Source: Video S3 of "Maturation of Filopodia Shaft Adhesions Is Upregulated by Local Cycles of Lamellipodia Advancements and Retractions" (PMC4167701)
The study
The authors film cultured fibroblasts spreading on fibronectin-coated surfaces and ask how integrin adhesions on filopodia (thin finger-like protrusions) behave over time in relation to the lamellipodium (the thin, sheet-like cell edge).

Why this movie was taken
It is used to follow the cell edge around one filopodium adhesion. The cell is a rat embryonic fibroblast (REF52) stably expressing β3-integrin-EGFP, on fibronectin-coated glass, with no drug treatment described. Green is β3-integrin-EGFP, whose clusters mark cell-substrate adhesions; red is the lipid dye DiI, marking cell membrane. Single panel, confocal fluorescence overlay, live at 37°C. The white rectangle marks the filopodium adhesion region that was analysed. Frames are 18 s apart; the printed clock runs from 0 to 1602 s, about 20 to 47 min after plating. Scale bar 10 µm. The 488 nm laser was turned up once during the sequence to compensate for photobleaching, so a sudden change in green brightness may be technical.

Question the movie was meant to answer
How does the cell edge near the boxed filopodium adhesion move over time, and what, if anything, happens to the adhesion?

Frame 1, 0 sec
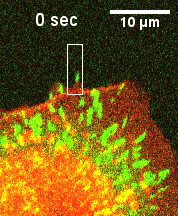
This fibroblast is still spreading, and it holds the fibronectin-coated glass through β3-integrin, whose clusters link the matrix to actin via adaptors such as talin. Two kinds of actin protrusion explore the surface: filopodia, built on parallel bundles, and the lamellipodium, a thin sheet pushed out by branched actin and drawn back by retrograde flow and myosin. In other work, integrins cluster along filopodia shafts as well as beneath the sheet, and adhesions that come under tension grow and align with the pull. The movie asks what happens to a filopodium adhesion as the sheet's edge moves around it.

At the start, the boxed adhesion is a small streak of β3-integrin about 1.5 µm long, lying 1–2 µm ahead of the main membrane edge. DiI shows only a faint membrane bump at its base, so the filopodium shaft is probably too thin to resolve. Behind the edge, larger adhesions point roughly outward, as expected if contractile actin is pulling on them. On one flank the cell has a broad, thin sheet with few adhesions near its margin, consistent with recent protrusion. Near the box, the DiI-rich rim may be ruffled or folded membrane. One frame cannot say whether that edge is advancing or retreating.

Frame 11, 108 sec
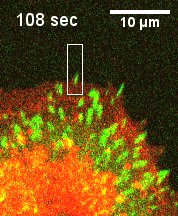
The cell edge is switching locally between protrusion and retraction while the adhesions largely hold their positions. On the flank that had the broad, thin sheet, the margin pulls back by up to about 4.5 µm. It is already withdrawing by 36 s, with a DiI-rich rim, and by 108 s it is scalloped between β3-integrin adhesions, as if these pin it against inward pull. Myosin contraction or reduced actin assembly could drive this. At the corner, an adhesion once at the sheet's margin now projects beyond it, so edge withdrawal can leave an adhesion exposed.

On the opposite flank, a thin sheet advances about 3 µm, mostly after 36 s, probably by branched-actin assembly. Near the box the edge holds still or dips slightly until 72 s, then creeps forward roughly 1 µm by 108 s and reaches the base of the filopodium adhesion. That adhesion stays nearly in place at about 1.7 µm long, with its tip still ahead of the clear DiI edge, so the sheet's arrival has not visibly enlarged it.

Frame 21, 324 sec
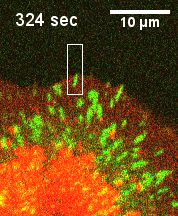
The lamellipodium sweeps over the filopodium adhesion and then recoils, and the adhesion begins to grow once the sheet has covered it. The sheet that was advancing earlier passes the adhesion's tip by 144–162 s and at 180 s reaches more than 2 µm beyond it. Within the next 36 s that flank snaps back almost 4 µm, leaving a DiI-rich rim, probably a ruffle, while the most advanced part of the edge lies on the other side of the adhesion. The edge stands less than 1 µm ahead of the tip around 252 s and is level with it by 324 s. The β3-integrin tip keeps its place but the base extends inward, so the streak lengthens from about 1.7 to 2.3 µm. Its integrin signal rises by roughly a quarter while the large cluster behind it dims slightly, which argues for local recruitment. Coupling to rearward-flowing lamellipodial actin would explain growth at the inner end.

The scalloped flank reverses too: a smooth sheet starts to refill it by about 180 s and gains 3–4.5 µm by 252–288 s, probably through renewed branched-actin assembly. Its older adhesions end up behind the edge, and a small new β3-integrin cluster appears in the fresh sheet by 252 s. By 324 s this flank has begun to draw back again.

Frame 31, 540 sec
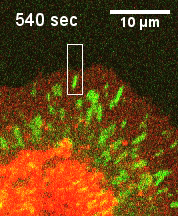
The lamellipodium keeps cycling around the boxed adhesion, but its swings here mostly carry the edge beyond the adhesion's tip. A protruding lobe rises on one side of the adhesion by 432 s, then that side withdraws. By 540 s the leading lobe lies on the other side, about 2 µm ahead of where that edge stood at 324 s. Actin assembly is therefore probably shifting along the margin. The β3-integrin streak, now just inside the sheet, reaches about 2.4 µm as its base creeps a little farther inward, and it continues to brighten while the large cluster behind it dims. The adhesion is therefore still strengthening under the sheet, though elongation is slowing.

The refilled flank retracts again by 360–378 s with a DiI-rich rim, then re-extends. DiI-rich membrane appears farther inward at 432 s and fades by 540 s, as a ruffle travelling rearward would. In the corner adhesion, two neighbouring β3-integrin patches become one continuous streak of about 4 µm, probably elongating inward under actomyosin pull. A pair of small new β3-integrin patches appears between the corner adhesion and the large cluster by 432–540 s, so adhesions are both maturing and forming behind this part of the edge.

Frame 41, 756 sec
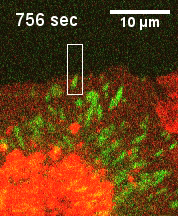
The lamellipodium goes on relocating its leading point along the margin, and the boxed adhesion stays anchored. The lobe beside it has withdrawn by 576 s, with DiI-rich membrane near the adhesion, and the edge then mostly hovers within about 1 µm of the adhesion's tip. By 756 s the most advanced lobe lies farther toward the corner adhesion, so protrusion has probably shifted sideways. The β3-integrin streak remains about 2.0–2.5 µm long. It dims by about a fifth, as do the corner adhesion and the large cluster, so bleaching can explain this. Adhesions deeper in the cell lose rather more, which suggests that some are also disassembling.

The new β3-integrin patches beside the corner adhesion strengthen against this bleaching, so they are maturing. Beyond the corner, the sheet retracts 2–3 µm by 594 s, then recovers and advances past its starting line. DiI-rich membrane lies well behind that edge at 648 s, consistent with a rearward-moving ruffle. The corner adhesion keeps its 4 µm length. A lobed, DiI-rich body without clear β3-integrin streaks appears by 702 s and meets this sheet by 756 s, perhaps a neighbouring cell or a bleb.

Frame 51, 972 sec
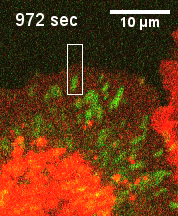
The fibroblast's protrusive activity shifts back to the boxed adhesion, and the lamellipodium moves well past it without dislodging it. The lobe near the corner adhesion sinks by 810 s, and by 864 s a peaked lobe stands over the box, about 2 µm beyond the adhesion's tip. It then broadens into a smooth arc, still 1–2 µm ahead at 972 s, probably as branched actin assembly spreads along the margin. At 918 s a thin DiI spike briefly projects from this edge, perhaps a new filopodium. The β3-integrin streak keeps its place, at 2–2.5 µm long, with any lengthening too small to be sure of.

Beyond the corner, the sheet withdraws by 864 s, leaving a gap that partly refills by 972 s; a small β3-integrin cluster stays at this margin, as if pinning it. Some inner adhesions fade while the corner one stays bright, so selective disassembly may add to bleaching. The DiI-rich body retreats, then extends new lobes well ahead of the sheet, making a blebbing neighbouring cell more likely.

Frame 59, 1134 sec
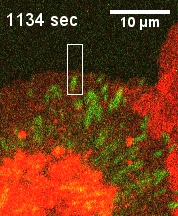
The lamellipodium edge falls back to the boxed adhesion and then regains part of the lost ground, while the adhesion itself stays anchored. The arc is still about 2 µm ahead of the tip at 1008 s, then collapses by 1026 s and is level with the tip by 1044 s. At 1080 s lobes protrude farther along the margin on either side, leaving the edge lowest beside the adhesion. By 1134 s the margin is a smooth arc about 1 µm ahead of the tip, probably because branched-actin assembly has spread between the lobes. The β3-integrin streak holds its position at about 2.5–3 µm, so this rapid withdrawal neither dissolves it nor visibly makes it grow. Nearer the margin, between it and the corner adhesion, another small β3-integrin cluster has become distinct by 1080 s, so the cell is adding grip close to where its edge keeps returning.

Beyond the corner adhesion, the sheet refills its gap by 1080 s, then drops back 1–2 µm by 1116–1134 s with DiI-rich membrane, probably a ruffle. Its small β3-integrin cluster stays put, again at or just beyond the margin. The probable neighbour closes against this sheet and pushes a lobe about 3 µm toward the corner adhesion. β3-integrin adhesions persist alongside it, so it may be overlapping the sheet rather than displacing it.

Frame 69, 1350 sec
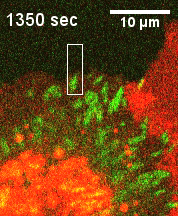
The fibroblast's lamellipodium still fluctuates around the boxed adhesion, which stays anchored. By 1242 s the edge is back near the adhesion's tip, and by 1296–1314 s one side has slipped up to about 1 µm behind it, while a lobe persists on the corner-adhesion side. A new lobe rises on the withdrawn side by 1350 s, leaving a notch beside the adhesion, so protrusion is probably restarting locally rather than along the whole margin. The β3-integrin streak remains about 2.5 µm long but is now nearly twice as wide as at the start, a broadening that was already under way before the brightness change. Its sudden brightening between 1260 and 1296 s is shared by all adhesions, 1.4- to 1.6-fold, as expected from the laser increase, so it is not evidence of integrin recruitment. Inner adhesions become clearer too, but they stay weak relative to the boxed and corner adhesions, so selective loss of integrin from inner adhesions remains likely.

The probable neighbour extends to 1152 s, draws back by 1188 s, then re-extends a DiI-rich lobe that reaches the corner adhesion by 1350 s. The small β3-integrin cluster at the sheet's margin stays in place as this membrane covers it, supporting overlap rather than displacement.

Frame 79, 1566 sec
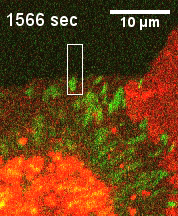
The fibroblast's lamellipodium makes two brief excursions near the boxed adhesion and then settles into a lower, smoother margin, while the adhesion stays anchored. At 1422 s a peaked lobe rises 2–3 µm to the withdrawn side of the adhesion and about 2 µm beyond the level of its tip, with a notch farther along that flank; directly over the adhesion the edge is barely ahead. By 1458 s this lobe has collapsed, so local branched-actin assembly was probably short-lived. At 1476 s a narrow DiI spike, under 1 µm wide, projects about 2 µm ahead of the adhesion itself and is gone by 1512 s; its shape suggests a filopodium extending from the old adhesion site. From 1512 s the edge lies close to the tip and slopes back along the withdrawn-side flank, about 2.5 µm behind its earlier lobe. The β3-integrin streak remains about 2.5 µm long, perhaps slightly more upright.

Deeper adhesions toward the neighbour, including a broad fan-shaped one, become fainter and more diffuse by 1512–1566 s, somewhat more than the boxed and corner adhesions do. Renewed bleaching contributes, but partial disassembly or a small focus change could add to this.

The probable neighbour bulges outward by 1404–1422 s, then draws back its outer margin while still touching the corner adhesion. The small β3-integrin cluster beneath it holds its place.

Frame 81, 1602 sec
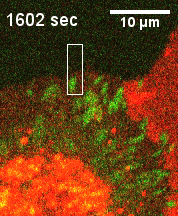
The fibroblast's lamellipodium starts another small protrusion around the boxed adhesion, which stays anchored. By 1584 s a low lobe rises on the corner-adhesion side, and by 1602 s it stands about 1 µm ahead of the adhesion's tip, while the other flank creeps forward less. Branched-actin assembly has probably restarted here. The β3-integrin streak still measures about 2.5 µm, and the neighbour's contact with the corner adhesion is little changed.

Over about 27 minutes, this filopodium adhesion has therefore outlasted repeated advances and withdrawals of the sheet. The edge began behind its tip and ends just beyond it, despite excursions of 2–2.5 µm. Most of the adhesion's elongation, from about 1.7 to 2.4 µm, came in the few minutes after the sheet first covered it, by inward extension of its base; later it mainly broadened. Because the edge repeatedly fell back to near its tip, the adhesion may help limit withdrawal, probably by linking actin to fibronectin. This movie shows only that association: without perturbing the adhesion, it cannot establish that it holds the edge.

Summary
This spreading fibroblast grips fibronectin through clustered β3-integrin, which in other work is linked to actin by adaptors such as talin. Its lamellipodium repeatedly protrudes and withdraws, probably as branched-actin assembly competes with retrograde flow and myosin pull. In another movie of this study, with the myosin light chain kinase inhibitor ML-7, the edge moved only about 1 µm or less in 5 min, against 1.5–3 µm here over a similar time, which supports a part for myosin. At 0 s the boxed filopodium adhesion lay just ahead of the main edge, its tip about 2 µm out. The sheet reached its base by 108 s, passed its tip by 144–162 s and stood more than 2 µm beyond it at 180 s, then recoiled. The edge afterwards oscillated between the tip and about 2 µm beyond, with a long advance at 864–1008 s and returns to the tip at 1044 s and 1296–1332 s; a narrow spike crossed the same line at 1476 s. The adhesion lengthened from about 1.7 to 2.4 µm mostly between 108 and 432 s, and later widened from about 0.6 to 1.1 µm. Its tip moved inward only about 0.6 µm, a movement partly shared by nearby adhesions. A DiI-rich body, probably a neighbouring cell, appeared by 702 s and reached the corner adhesion by 1350 s.

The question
The edge advances to the filopodium adhesion, passes it, and then repeatedly withdraws to near its tip before protruding again. After the sheet covers the adhesion, no frame shows the edge back behind its base; local slips reach only about 1 µm behind the tip. The adhesion persists, becomes incorporated at the sheet's margin and matures: it elongates inward, gains β3-integrin while inner adhesions dim, and then broadens. The sequence 0, 108, 180, 216, 324, 432, 864–1008, 1044, 1314 and 1602 s shows this. By contrast, in another movie of this study (Video S7) the edge moves well past a filopodium adhesion, which fades away within about 10 min. Repeated return of the edge to the adhesion therefore goes with survival and growth. Whether the adhesion also holds the edge is only suggested: other adhesions lie nearby and nothing was perturbed here. The laser increase between 1260 and 1296 s cannot be read as integrin recruitment.

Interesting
1. The boxed adhesion grows mainly from its inner end: its base moves inward about 1.5 µm, its tip only about 0.6 µm. Its early elongation, about 0.13 µm per minute, resembles the roughly 0.15 µm per minute of focal adhesions in U2OS cells, where growth follows myosin-driven actin retrograde flow more than tension level (PMC3726642). Confidence is good for the growth, low for the mechanism. An actin marker with graded myosin inhibition would test it.

2. Integrin is redistributed toward the edge. Adhesions near the cell body lose β3-integrin signal relative to the boxed and corner adhesions, while new clusters form between these two by about 540 s and nearer the margin by 1080 s. Confidence is moderate, because bleaching and focus also act. A photostable second adhesion marker would help.

3. β3-integrin clusters persist where the probable neighbour's membrane covers the sheet (1134–1602 s), so the cells may overlap without the sheet releasing its grip. Confidence is moderate for persistence, low for which cell lies on top. Differently labelled cells imaged in z-stacks or TIRF would resolve this.

4. Compact DiI-rich spots lie between the cell body and the edge through most of the movie. They may be endocytic vesicles carrying membrane inward, perhaps after ruffling. Confidence is low: dye aggregates could look alike. An endosome marker with a fluid-phase dextran would distinguish them.

